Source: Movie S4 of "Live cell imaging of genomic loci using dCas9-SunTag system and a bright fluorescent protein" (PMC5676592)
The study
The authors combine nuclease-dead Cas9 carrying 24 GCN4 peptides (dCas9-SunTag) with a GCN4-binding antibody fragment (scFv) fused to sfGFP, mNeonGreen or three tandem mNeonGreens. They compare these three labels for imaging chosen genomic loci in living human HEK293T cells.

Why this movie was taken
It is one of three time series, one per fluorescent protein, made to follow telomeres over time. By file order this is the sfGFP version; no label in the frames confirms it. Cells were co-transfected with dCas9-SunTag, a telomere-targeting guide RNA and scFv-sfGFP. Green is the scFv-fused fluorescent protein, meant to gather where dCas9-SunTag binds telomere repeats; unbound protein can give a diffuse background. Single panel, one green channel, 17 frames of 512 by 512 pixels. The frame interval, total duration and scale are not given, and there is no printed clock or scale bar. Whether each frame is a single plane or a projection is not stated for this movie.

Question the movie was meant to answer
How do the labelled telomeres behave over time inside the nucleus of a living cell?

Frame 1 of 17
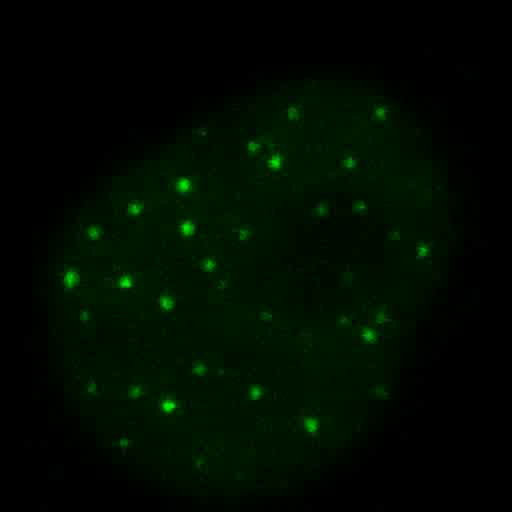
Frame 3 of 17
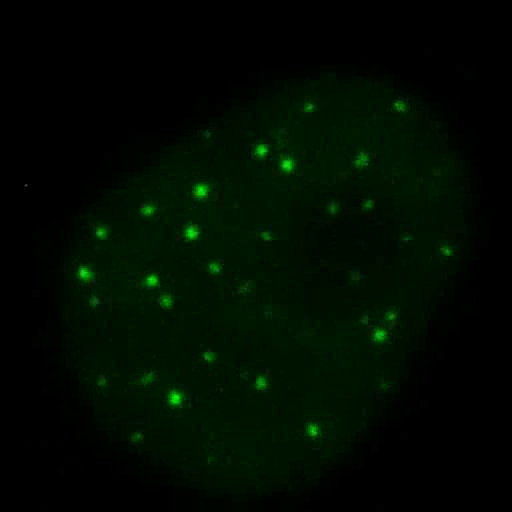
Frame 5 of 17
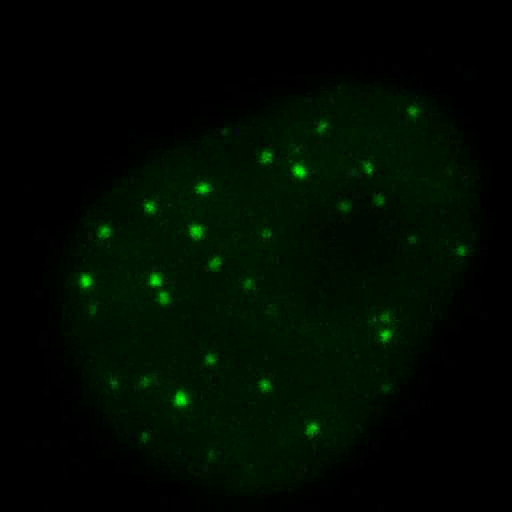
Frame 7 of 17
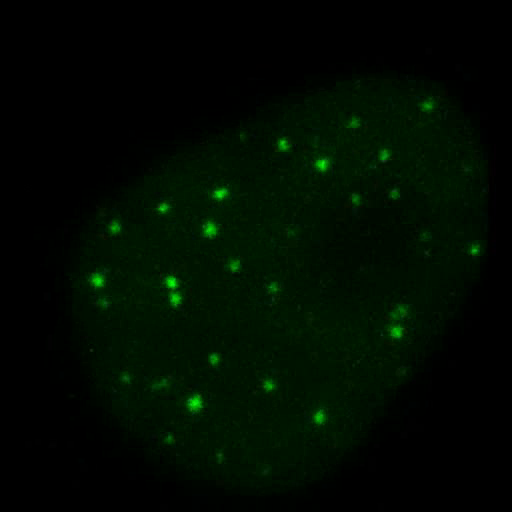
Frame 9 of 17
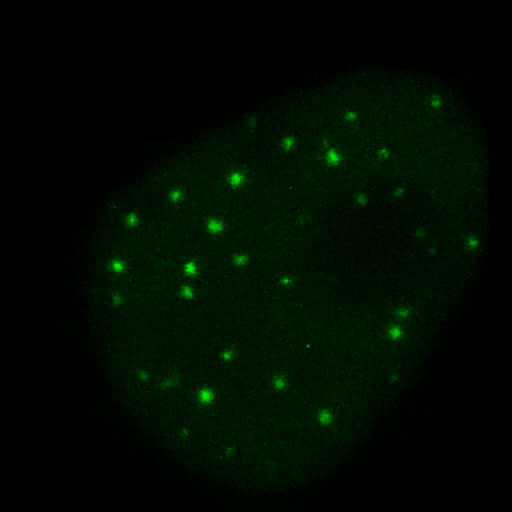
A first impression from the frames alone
Telomeres sort into two interleaved groups that slide past each other, with rim telomeres in between: the nucleus may be rolling, or its upper and lower chromatin shearing. Seen in frames (positions estimated by eye, relative to the brightest lower-interior telomere): by frame 17, one set has shifted toward the nucleolar side by roughly 10-13% of nuclear length. It comprises one member of the bright pair, the two weak interior telomeres, the inner member of the upper-border pair, the two telomeres beyond it toward the tip, and one bright upper-border telomere. A second set stays within about 4%, although its members lie directly among the first. It comprises the other member of the bright pair, the two telomeres just above it, the three on the upper nucleolar edge and the lower-interior group. Most telomeres along the far and side rims shift by intermediate amounts. The same split is visible by frame 5, about 60% complete by frame 10, and nearly complete by frame 14. Inference: an in-plane strain cannot move close neighbours by such different amounts. Two depth layers can: rolling or tilt, or sliding of the top against the bottom of the nucleus, would give opposite shifts above and below and an intermediate shift at the equatorial rim. This one process would explain the bright pair's order swap, the upper-border pair's separation and the drift of the weak telomeres toward the nucleolus, which the notes treated as separate events. It requires a projection or a thick optical section, which the background does not specify.

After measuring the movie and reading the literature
Neighbouring telomeres slide past each other sideways
In one nucleus of three filmed, 31 tracked telomeres slid past close neighbours along one fixed direction by a graded amount, which could mean that the nucleus or its contents slowly tilted out of the viewing plane, but depth was never seen.

The test that would settle this finding, whether each telomere's shift depends on its depth, cannot be run because the movie carries no depth. What follows concerns one nucleus.

The sliding itself is real. I tracked 31 telomeres through all 17 frames and removed the best in-plane drift, rotation and stretch. The remaining motion spreads 19.5 px along image horizontal and 5.9 px across it; no isotropic random-walk simulation of 2,000 was as one-sided. It builds up over the movie, and persists in the 20 brightest spots. Close neighbours move oppositely (r -0.63, p 0.0015), and smooth in-plane deformation does not explain it. The bright pair swaps order, from +41 to -35 px, at nearly constant vertical spacing.

The reader's two groups are not supported. Shifts form one continuous distribution; one Gaussian is preferred. The test would detect two pure groups 35 px apart, but has little power if an intermediate class is added. Rim telomeres are not clearly intermediate (p 0.08). Graded shifts are what telomeres at many depths would show, so this counts against two layers, not against tilt.

Tilt or depth-dependent sliding is my best explanation, at about 55%. The tracks need a third dimension, more so than 60 of 60 simulated sets of independent one-axis walks. A known 3D rotation, Movie S1, gives the same signature, although far more cleanly.

Several measurements go against it. The outline does not narrow horizontally, although a 0.55-0.65 rad roll predicts 12-17%. The rigid model fits well, but one-axis walks allow almost as good a rigid fit relative to their own limit, so this does not show rigidity. Tilt angle is undetermined from 0.15 to 0.8 rad. Persistence between disjoint windows is modest (r 0.40; p 0.08 against one-axis walks). S5 is negative and S6 only partial. Roll and internal shear cannot be separated.

An imaging cause is not excluded: the motion lies along the image axis, as in the rendered rotation. Irregular drift, a fixed field edge, and an unnarrowed outline speak against a turning camera. Drift during stack acquisition fails because the shift outlasts the drift reversal.

The paper reports confined diffusion and, in Figure S1, three selected tracks per label; no collective motion appears. Its 0.31 s per frame and 7200 s bar conflict, so speed is unknown. The nearest opened paper, PMC4560783, states that out-of-plane rotation is not seen in its adherent cells. What remains new is one nucleus in which in-plane correction leaves large ordered displacements; their cause is untested.

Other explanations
Rigid roll versus internal layer shear: equal-parameter fits 3.59 vs 3.71 px, not decisive. The unchanged outline favours shear or a small roll; nothing shows shear directly.

Independent telomere wandering, possibly one-axis, about 25%. For: disjoint-window p 0.08; rigid fit no better than such walks after rank-3 gain. Against: 60 of 60 simulated walks fit a third dimension less well, opposite neighbours, and no reason for one-axis wandering.

Virtual camera rotation or instrument axis, about 12%. For: the shift lies along image horizontal, exactly as in rotating Movie S1. Against: irregular translation, the field edge near x 488 cutting the nucleus at frames 10-11, no outline foreshortening, S5 and S6 lack it. Not excluded.

Drift during a z-stack, about 8%. Against: drift reverses after frame 10 while the residual stays (coefficient -14.7 at frame 11, -16.0 at frame 17); velocity regression -0.08 px per px, detrended r -0.39. It may account for wobble of about 2 px.

Smooth in-plane strain: not supported.

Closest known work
Nearest opened: PMC4560783, Imaris tracking of telomeres and other loci in surface-adhering cells; corrects drift and in-plane rotation and states that no out-of-plane rotation is seen. Same: many loci used to judge whole-nucleus motion. Left as new: one HEK293T nucleus with a possible, unproven, out-of-plane mode.

PMC2585561 (passages opened): 3D telomere tracking every second; drift subtracted, rotation negligible at the times used.

PMC10786458 (passages opened): local heating displaces chromatin by more than 1 um while nuclear area and lamina shape are unaffected. Same: contents moving in a stable outline. Differs: imposed, not spontaneous.

PMC10022681 (passages opened): mentions coherent chromatin motion; no match for roll.

PMC4263375 (abstract only): meiotic mouse nuclei rotate with telomere movement; a different process.

Rotation of interphase nuclei is established knowledge. My ten searches found no report from this dataset, but returned few papers on nuclear rotation, so absence is weak evidence.

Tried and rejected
- Two discrete groups: one Gaussian preferred, with limited power for a blurred split.
- Smooth in-plane field: not significant.
- Drift-velocity skew: does not follow the drift reversal.
- Misassigned faint tracks: effect persists in 20 bright spots.
- Rigid fit as proof of rigidity: withdrawn, one-axis walks do about as well relative to rank 3.
- Rigid versus shear: inconclusive.
- Saturation: at most 4 pixels at or above 250 per frame.
- Excluded tracks: 31, 33, 34 (too faint), 20 (lost after frame 14).
- Depth-dependence test: cannot be run.

